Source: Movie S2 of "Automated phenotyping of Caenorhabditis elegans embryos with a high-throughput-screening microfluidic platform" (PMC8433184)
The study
The authors built a transparent PDMS-on-glass chip that holds many C. elegans embryos in place, so that their development can be imaged for hours under different chemical solutions and scored automatically. Embryos are extracted by bleaching gravid adults, suspended in S-medium and drawn into the chip by a syringe pump. The chip has eight parallel lanes, each a chain of 100 embryo incubators with 10 µm gates, meant to hold one embryo each; a lane's incubators span 12.3 mm.

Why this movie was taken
It documents the device itself, as a real-time scan across the lanes after the initial embryo loading was finished and before long-term imaging. The view is a low-magnification, greyscale transmitted-light image with no fluorescent marker. Because it is a scan, the field of view travels over the chip. The strain (wild-type N2 or the hsp-6::gfp reporter) and the frame interval are not stated for this movie. Scale bar 0.5 mm.

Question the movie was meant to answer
What is the state of the embryo incubators along and across the lanes once loading has ended?

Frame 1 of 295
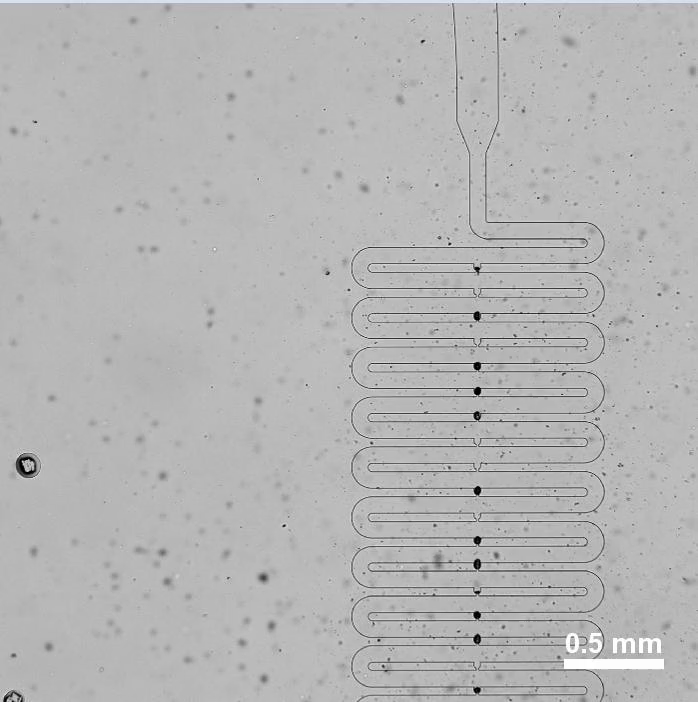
The system is a lane of *C. elegans* embryos, each a self-contained animal in an eggshell that survives bleaching of its mother and lets development continue outside her on its own yolk. The experiment will follow that development for hours under different solutions; this scan first asks which incubators hold an embryo.

The lane is a flow trap. Each incubator is a pocket narrowing to a 10 µm gate, a shortcut across one loop of the serpentine. An embryo, typically about 50 by 30 µm, cannot pass the gate, so it should plug the shortcut and divert later embryos around the loop to free pockets. The pockets open toward the wide channel, so this is probably the upstream end.

Loading here is incomplete. Of 18 visible incubators, ten hold a compact dark body of embryo size, six are empty, and two, including the first, hold only a smaller dark mass at the gate, perhaps debris or a damaged embryo. Empty pockets lie between filled ones, so either embryos passed some open traps or trapped ones later came loose. No embryo is seen stranded in the loops. The embryos look dark probably because their yolk- and lipid-rich cells scatter light; stage and viability cannot be read at this magnification.

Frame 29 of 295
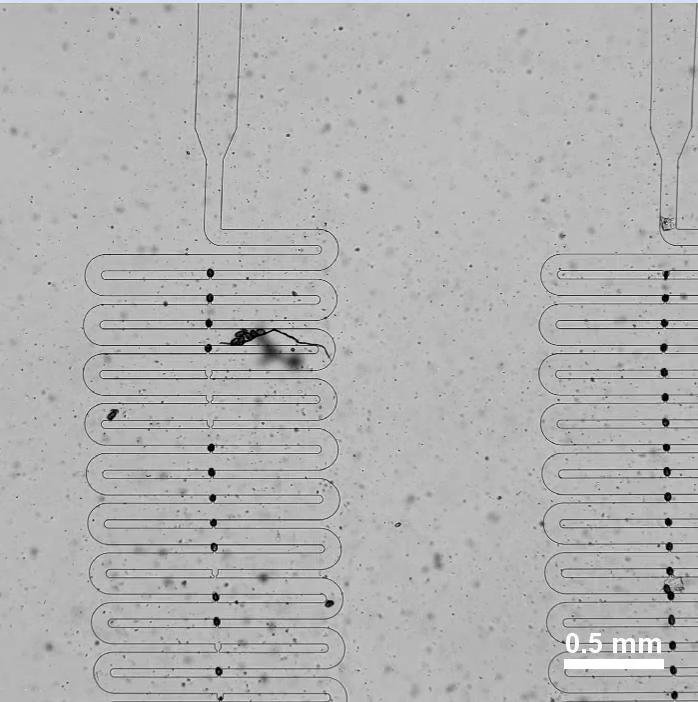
Embryos in the second lane are still being carried by slow flow after loading. A joined pair slides about 0.2 mm along its loop into a bend, while a single embryo farther down drifts into the opposite bend. Each moves away from the wide channel, supporting its reading as the inlet. As eggshell-enclosed embryos cannot swim, residual pressure is probably driving them. Both lie downstream of open pockets. They probably passed these, perhaps because too little flow crosses the gates to pull them in or because the pair is too bulky, although embryos that had come loose from a gate would look the same.

Occupancy varies between lanes. In the second, 12 of 18 visible incubators hold an embryo-sized body, five are empty (three in a row), and the last has a small dark mass. In the third, all 18 are occupied, but the first holds a smaller, ragged body, so 17 clearly hold embryo-sized bodies. One of these sites has two bodies beside a translucent scrap, possibly carcass remains left by bleaching, so it may break the one-embryo rule. The trapped embryos stay put, as expected if the gates hold them.

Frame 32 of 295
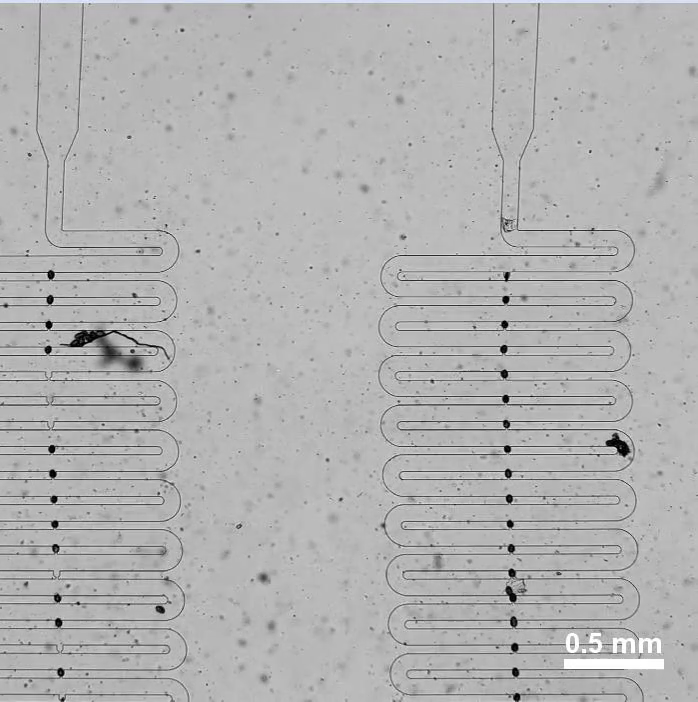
Free embryos in the second lane are still drifting, and at unequal speeds. The single embryo moves 50–60 µm in three frames around its bend and starts along the return limb, where the next incubator is already filled. The joined pair covers about 25 µm in two frames before leaving view, a little over half the single embryo's pace and no slower than before its bend. Its bulk may drag on the wall. The open pocket it has just passed may also let part of the flow take the shortcut, leaving less to push the pair round the loop, whereas the single embryo rounds the loop of a filled pocket.

Clumping is a second cause of uneven loading. In the second lane, several embryo-sized ovals sit fixed along a fibre in the loop just upstream of the three empty incubators. They may be embryos held back there, though later embryos evidently got past, since pockets beyond are full. In the third lane, now seen full width, an irregular mass of about 0.1 mm, roughly channel-wide, stays in the bend around the eighth incubator, and a translucent scrap sits in the inlet. These are probably embryos stuck to carcass remains that bleaching did not dissolve, and they could slow later delivery of solution. All 18 of that lane's visible incubators remain occupied.

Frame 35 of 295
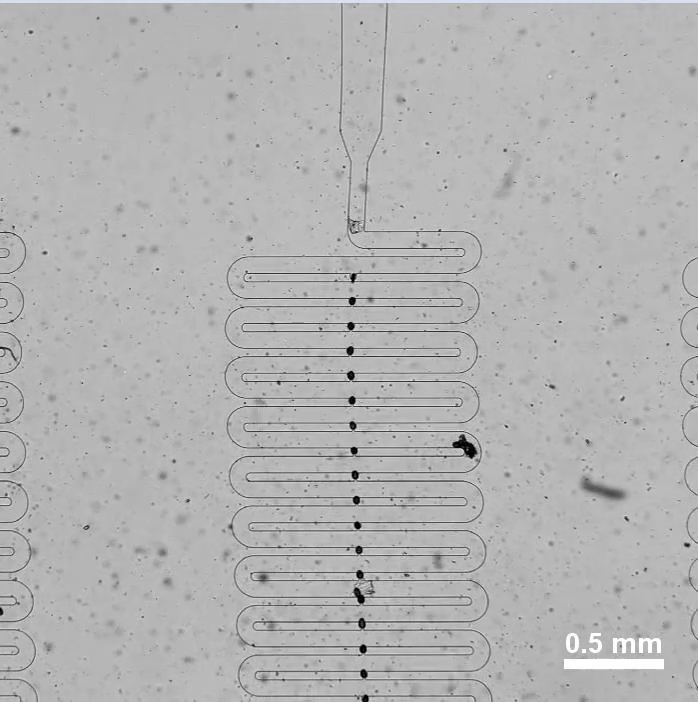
The third lane's embryos are settled near the inlet: none of its trapped bodies shifts relative to its gate, and no single embryo travels through the visible loops. The unbroken run of filled pockets, against the gaps in the other two lanes, supports the idea that each plugged gate sends later embryos onward, even though carcass remains entered this lane too. The irregular mass around the eighth incubator and the scrap in the inlet also hold their place and shape, so they are probably lodged or stuck to the wall. With nothing free to carry, this stretch gives no sign of whether fluid still moves through it.

Flow does persist in the second lane, where the single embryo advances another 40–50 µm or so along the return limb, toward the line of incubators, before reaching the edge of view.

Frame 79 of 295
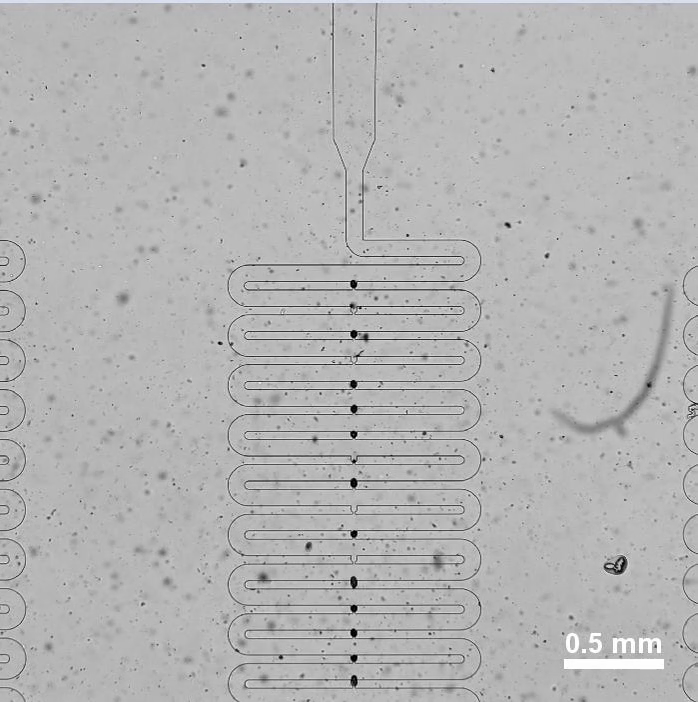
Trapped embryos in the newly scanned lanes are settled, but flow still carries a free body through the fifth. This body, close to embryo size but paler, starts just past the filled eleventh pocket, rounds that loop and heads back toward the open twelfth, about 0.9 mm in a dozen frames. A later arrival at a plugged gate is thus seen taking the loop, as the design intends.

In the fourth lane every visible incubator holds a dark body, though the first is small and two are partly translucent, perhaps damaged embryos or bleaching remains. In the fifth, 12 of 17 visible pockets hold embryo-sized bodies. The second, fourth, eighth, tenth and twelfth lack one, containing at most small debris, while all nine odd-numbered pockets are filled.

This alternation suggests that embryos did not meet all traps equally. Because the channel reverses at each bend, successive pockets open on opposite sides of a travelling embryo. In slow laminar flow, an embryo near one wall tends to stay there, so it may pass every second pocket without being drawn in. Too few arriving embryos, or later loosening of trapped ones, could also leave gaps, but neither alone explains why they alternate.

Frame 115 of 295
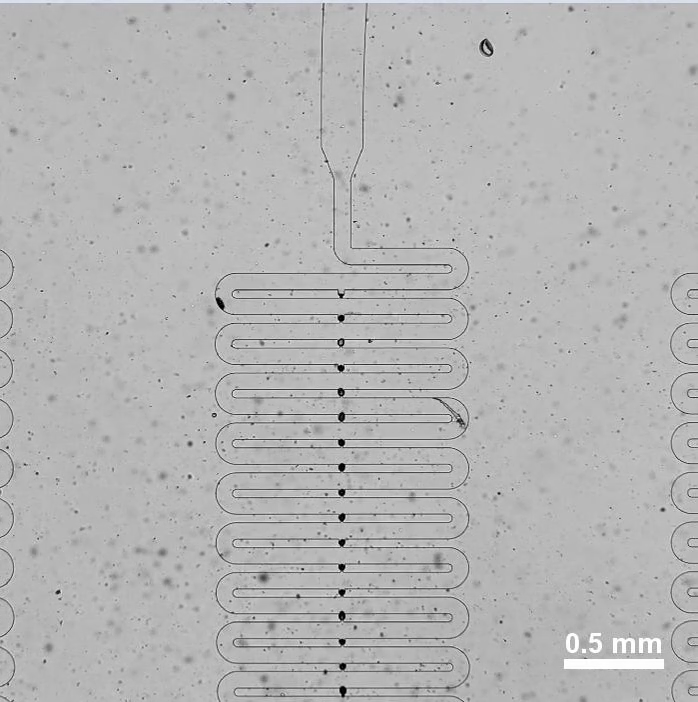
A free body in the fifth lane now passes an open incubator without being caught. Approaching the empty twelfth pocket, it swings from mid-channel to the pocket wall and tips toward the mouth, so some fluid probably still drains through the gate. Instead of seating, it slides past along the same wall, and its pace drops from about 70 to under 30 µm per frame. Weak suction at the gate could explain the miss; the body may also be too bulky or damaged to seat. Which wall an embryo follows is therefore not the only thing that decides capture.

The trapped embryos in the sixth and seventh lanes are settled, and both lanes are well filled near their inlets. In the sixth, about 13 of 17 visible pockets hold embryo-sized bodies; the second holds a translucent one, the sixth is empty, and the eleventh and twelfth hold only small masses. In the seventh, the first pocket has a small mass and the other 16 are occupied, two by paler-centred bodies, perhaps damaged embryos, though stage or orientation could also matter. Neither stretch repeats the fifth lane's alternation.

A dark body about 80 µm long, perhaps two embryos end to end, stays in a seventh-lane bend, probably stuck. A translucent scrap, probably cuticle that survived bleaching, fills much of the channel between the sixth lane's fourteenth and fifteenth incubators and could impede solution exchange.

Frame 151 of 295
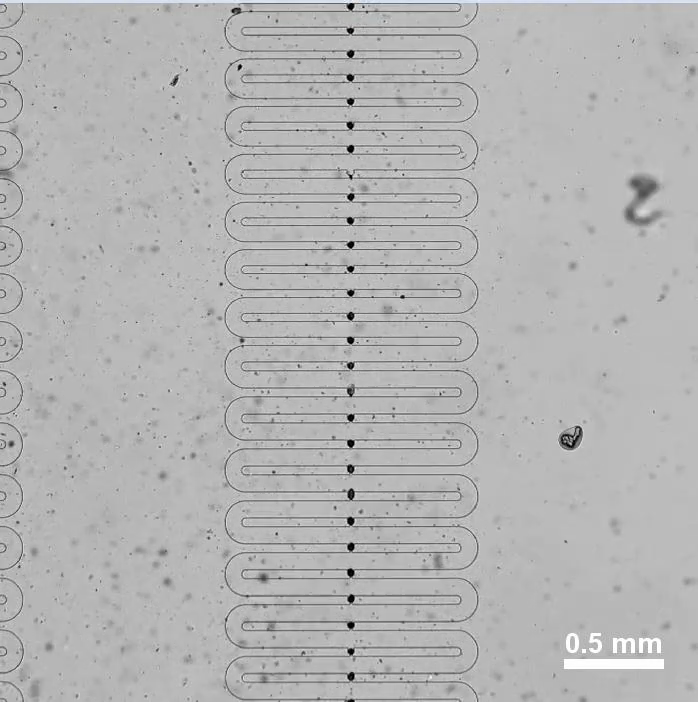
The eighth lane's embryos are settled and nearly fill its incubators, well beyond the inlet stretch seen in the other lanes. Of the 28 pockets now fully in view, 26 hold dark, embryo-sized bodies. One holds only a dark sliver at its gate, and one holds a paler, uneven body, perhaps a damaged embryo or carcass scrap. Filled pockets lie downstream of the unfilled one, so embryos travelled on past it, but such misses are rare here. This supports the idea that plugged gates send later embryos onward.

Near this lane's entrance, fibres about 0.4–0.5 mm long, carrying dark clumps, occupy the inlet elbow and first loop and stay put. They are probably cuticle remains with trapped embryos, although lint is possible. Bulky, irregular masses at the sixth and seventh pockets may break the one-embryo rule. Most embryos must have slipped past these remains or arrived before they lodged. The remains could still slow later solution exchange.

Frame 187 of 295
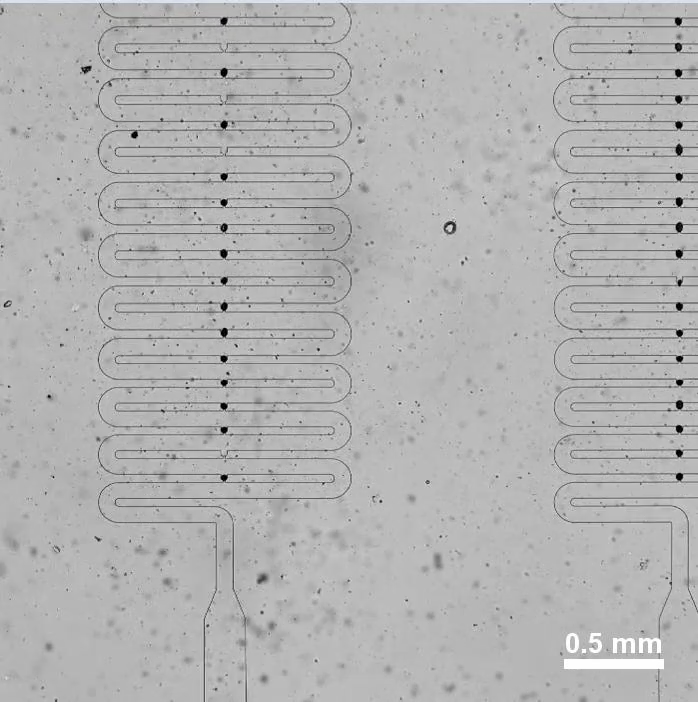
Embryos have reached the far ends of both lanes now in view, filling the eighth lane almost to its last incubator. Of its last 19 incubators, 18 hold embryo-sized bodies and one holds only a small mass. Long filled runs also pass through this lane's middle, but five pockets there lack a clear embryo. One is open and three hold only slivers or an arc of material. Across the mouth of the fifth lies a ragged clump with the pocket empty behind it, so bleaching remains can apparently block a trap.

In the seventh lane, 15 of the last 19 pockets are filled. The gaps are the second, fourteenth, sixteenth and eighteenth from the outlet, so three of the four alternate with filled pockets and all four lie on the same side of a travelling embryo. Embryos following one wall could miss these pockets, although this lane's inlet end shows no such pattern, so the effect is probably local.

A lone embryo-sized body lies in a seventh-lane loop beside the gaps and does not shift while in view. It is either stuck to the wall or in nearly still fluid. No obvious embryos lie in the visible outlet channels, though earlier losses cannot be excluded.

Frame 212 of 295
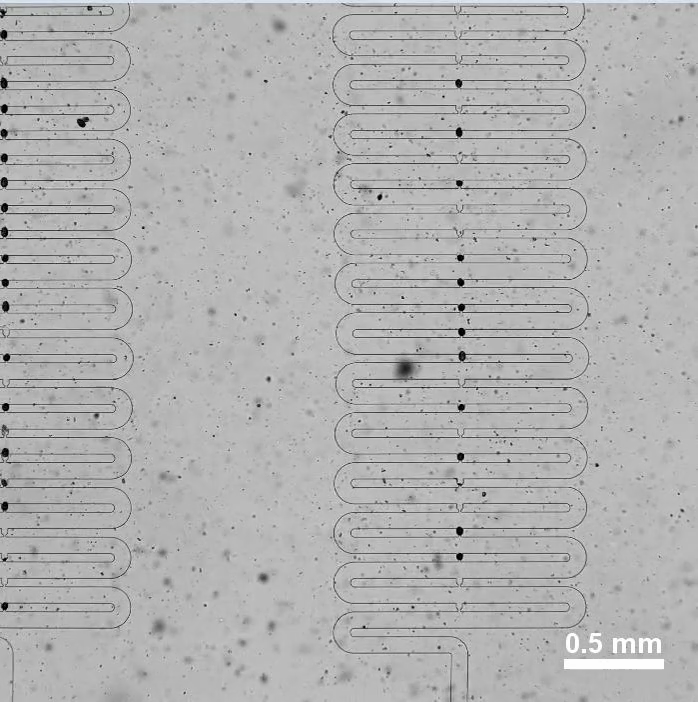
Embryos have not reached the outlet ends evenly. The sixth lane's last incubators are almost all empty, with only a few small dark masses at the gates, so its good filling is confined to pockets farther upstream, as at its inlet. Those inlet pockets probably captured most of the arriving embryos before supply ran out. The scrap near its fourteenth incubator may also have held embryos back.

The fifth lane is intermediate: 12 of its 25 visible pockets hold embryo-sized bodies. Filled and open pockets alternate in two stretches, but the favoured side switches between them. That fits embryos following one wall locally and sometimes changing sides, though sparse supply could also leave gaps. A small dark body in one loop stays put, so it is either stuck or in nearly still fluid.

The fourth lane is fuller, with several gaps toward its outlet, and a dark clump, possibly joined embryos, lies in one loop. Complete loading near an inlet evidently does not predict complete loading downstream.

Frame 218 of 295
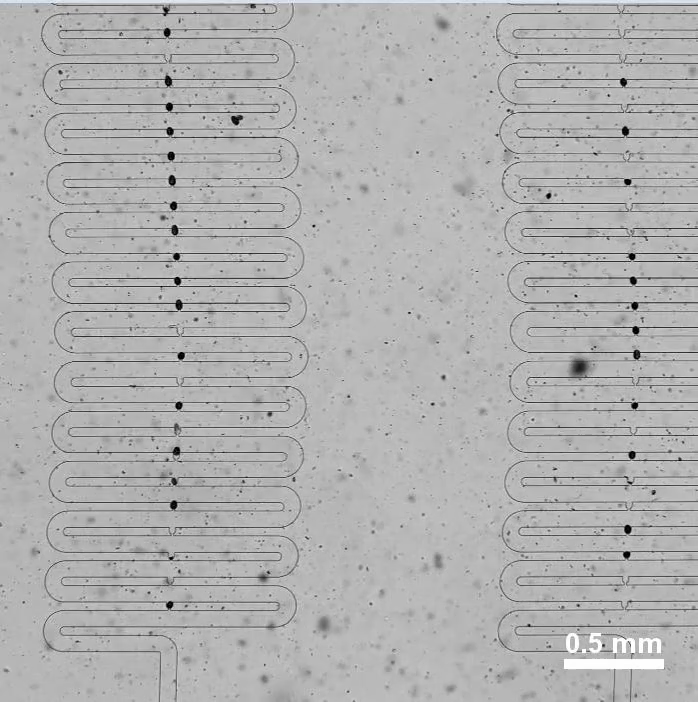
Slow flow still carries free bodies through the fourth lane. Its lobed clump, possibly joined embryos, drifts about 50 µm away from a bend and toward the line of incubators, changing outline as though turning. This is the inlet-to-outlet direction, so residual pressure probably drives it. The lane's trapped embryos stay at their gates, and the small free body in the fifth lane does not move.

The fourth lane's outlet end is now in full view. Of 25 visible pockets, about 16 hold embryo-sized bodies, five are open, and four hold small or translucent material. The last pocket is filled, so an embryo passed gates farther upstream to reach it. Counting from the outlet, pockets 2, 4, 6, 8, 10 and 12 all lack a clear embryo, while the odd-numbered ones up to 13, except the third, are filled. This repeated bias toward pockets on one side of a travelling embryo strengthens the wall-following explanation. No embryo was seen passing these pockets, however, and the fifth lane's free body missed an open pocket even after reaching its wall.

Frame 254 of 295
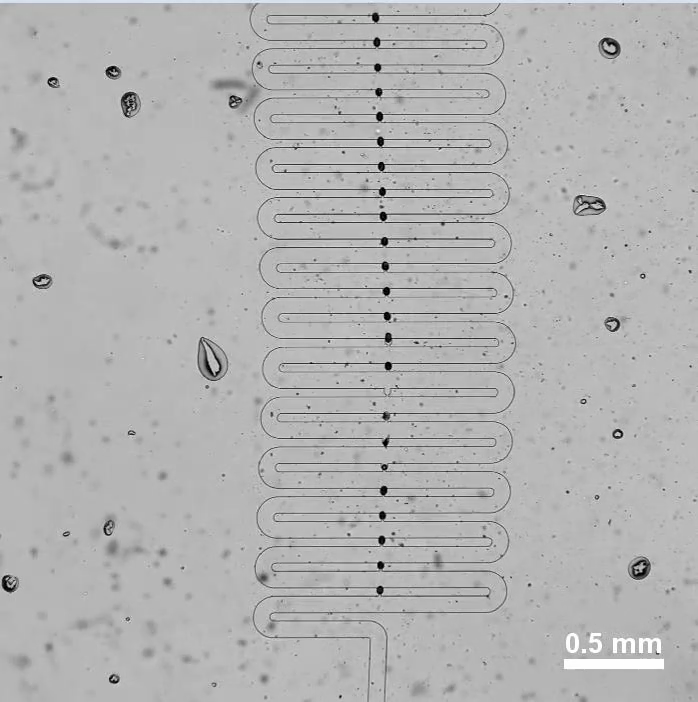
Free embryos or clumps are still travelling toward the outlet. In the third lane, an embryo-sized body rounds a bend, slips past an oval stuck in the channel, crosses the mouth of a filled incubator and goes on into the loop, about 0.65 mm in seven frames. This shows directly that a plugged gate sends later arrivals around it. A second body, starting beside another filled pocket, moves about 0.4 mm to the next bend. In the second lane, a dark clump travels about 0.75 mm in nine frames, again across a filled pocket. Other loose bodies in the third lane stay put while these pass, so they are probably stuck to a wall rather than sitting in still fluid.

These lanes' outlets are mostly filled, about 17 of 24 visible pockets in the third and 18 of 24 in the second. The first lane's outlet end is also well loaded. Of 24 visible pockets, 20 hold embryo-sized bodies, though one of these rests at the mouth of its pocket. One is open, and three beside it hold small or ragged material that may have blocked capture. Near its inlet, only ten of 18 were filled, so those gaps cannot simply reflect too few embryos. Exhausted supply may explain the sixth lane, but here embryos either bypassed open upstream traps or were lost from them after capture.

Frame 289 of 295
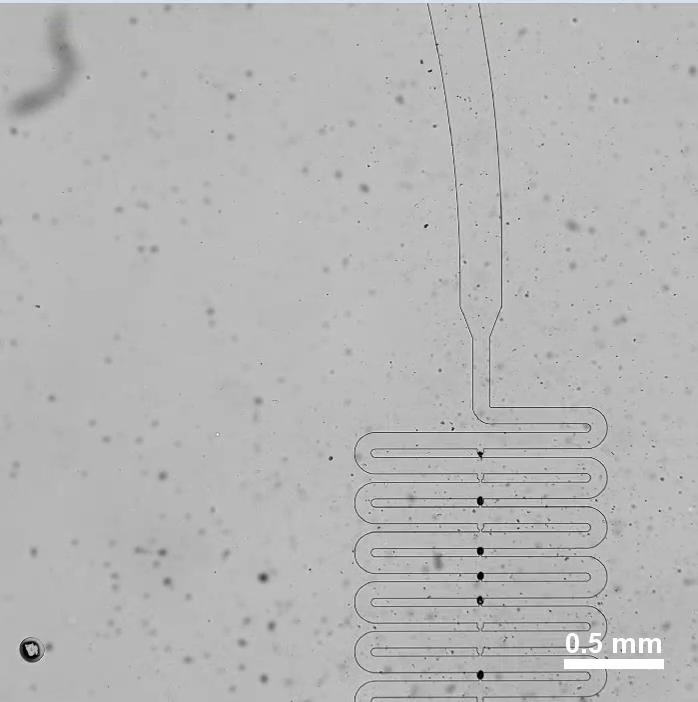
The first lane's embryos are concentrated away from its inlet. Followed back from the outlet, the middle holds long runs of filled incubators, including about a dozen in a row, but gaps become frequent near the entrance. This is the reverse of the sixth lane, so its gaps do not reflect supply running out partway along. These gates can capture: the same study's loading movie shows what appears to be this lane, with pockets 2 to 17 all occupied and two near the outlet still empty. If that was the same loading, some inlet embryos came loose afterwards, perhaps in a backflow, and may have been caught again downstream. If not, embryos passed these traps.

At the entrance, the first pocket still holds only a small mass, and pockets 2, 4, 8 and 9 are empty, whereas 3, 5, 6, 7 and 10 are filled. Wall-following could explain the same-side gaps at 2, 4 and 8, but not the filled sixth or empty ninth.

Ten of the first 18 pockets are filled, in the same pattern as at the scan's start, so there is no net capture or loss here during the scan. The wide supply channel in view contains no obvious embryos to fill the gaps. Midway, a dark clump beside a filled pocket stays put, probably stuck.

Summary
*C. elegans* embryos released from their mothers by bleaching are held in eggshells, which let each develop apart while solution flows past. They cannot swim, so flow delivers them. Each incubator's 10 µm gate is narrower than an embryo, which lodges there; later arrivals then take the loop, as free bodies are seen doing past filled pockets (frames 67–79 and 232–248).

Inlet stretches came first (frames 1–115). The first lane held ten embryo-sized bodies in 18 pockets, the second 12 of 18 and the third 17 of 18. The eighth lane was nearly full, apart from a few unfilled or blocked pockets in its middle (frames 151–187). Outlet stretches were uneven: the sixth lane was almost empty and the fifth held 12 of 25 (frame 212), while the third held about 17 of 24, the second 18 of 24 and the first 20 of 24 (frames 237–254).

Trapped embryos stayed at their gates, but free bodies drifted toward the outlet in the second, third, fourth and fifth lanes, so weak flow persisted. In the fifth, one reached the mouth of an open pocket and slid past (frames 82–86). The first lane's entrance kept the same pattern of filled and empty pockets from frame 1 to its return (frames 282–289). Development was not resolved.

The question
Most incubators seen hold one embryo-sized body, but loading is incomplete and varies both along and across lanes. The eighth lane is nearly full (frames 151, 187), and the third is nearly full at its inlet (frame 35). The first lane has gaps mainly near its inlet (frames 1, 289), whereas the sixth is well filled at its inlet (frame 99) but nearly empty at its outlet (frame 212). A few sites hold debris or possibly two bodies, and some embryos or clumps remain in loops. The movie answers the question partly: occupancy is clear where pockets are visible, but my counts do not cover every lane's full 100, and embryo identity, stage and viability cannot be judged.

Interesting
1. Open pockets may have been missed or emptied. Embryos often occupy alternate pockets (fifth lane, frames 79 and 212; fourth lane, frame 218), which lie on opposite sides of a travelling embryo, so embryos may follow one wall. Yet the fifth lane's free body came to the pocket wall and was still not held (frames 82–86). An earlier serpentine incubator study notes that efficient trapping usually needs higher pressure through the incubators (PMC4423638), so weak gate flow is a plausible second cause. In the first lane, the study's loading movie shows inlet pockets occupied that are empty here, so loss after capture is a third. The patterns are clear; the causes are not. Tracking each embryo through loading, a pressure pause and a gentle backflow would separate them.

2. Clumps, fibres and translucent scraps sit in several lanes (frames 32–35, 99–115, 151), and one clump lies across the mouth of an empty pocket (frame 165). They may be cuticle and embryos left by incomplete bleaching, and could block traps or slow solution delivery. Their presence is clear, but their identity and effect are uncertain. Filtering the suspension and timing dye exchange around them would test this.

3. Some trapped bodies are paler or translucent (frames 79, 115, 151). Hypochlorite normally strips only the outer vitelline layer and leaves the rest of the eggshell intact, with an inner barrier that excludes most small molecules (PMC5603424). Overlong bleaching might breach that barrier, but stage, orientation or debris could look similar. Confidence is low. Higher-magnification imaging, a dye that intact eggshells exclude and hatching scores would separate these; breached embryos might also respond differently to drugs.

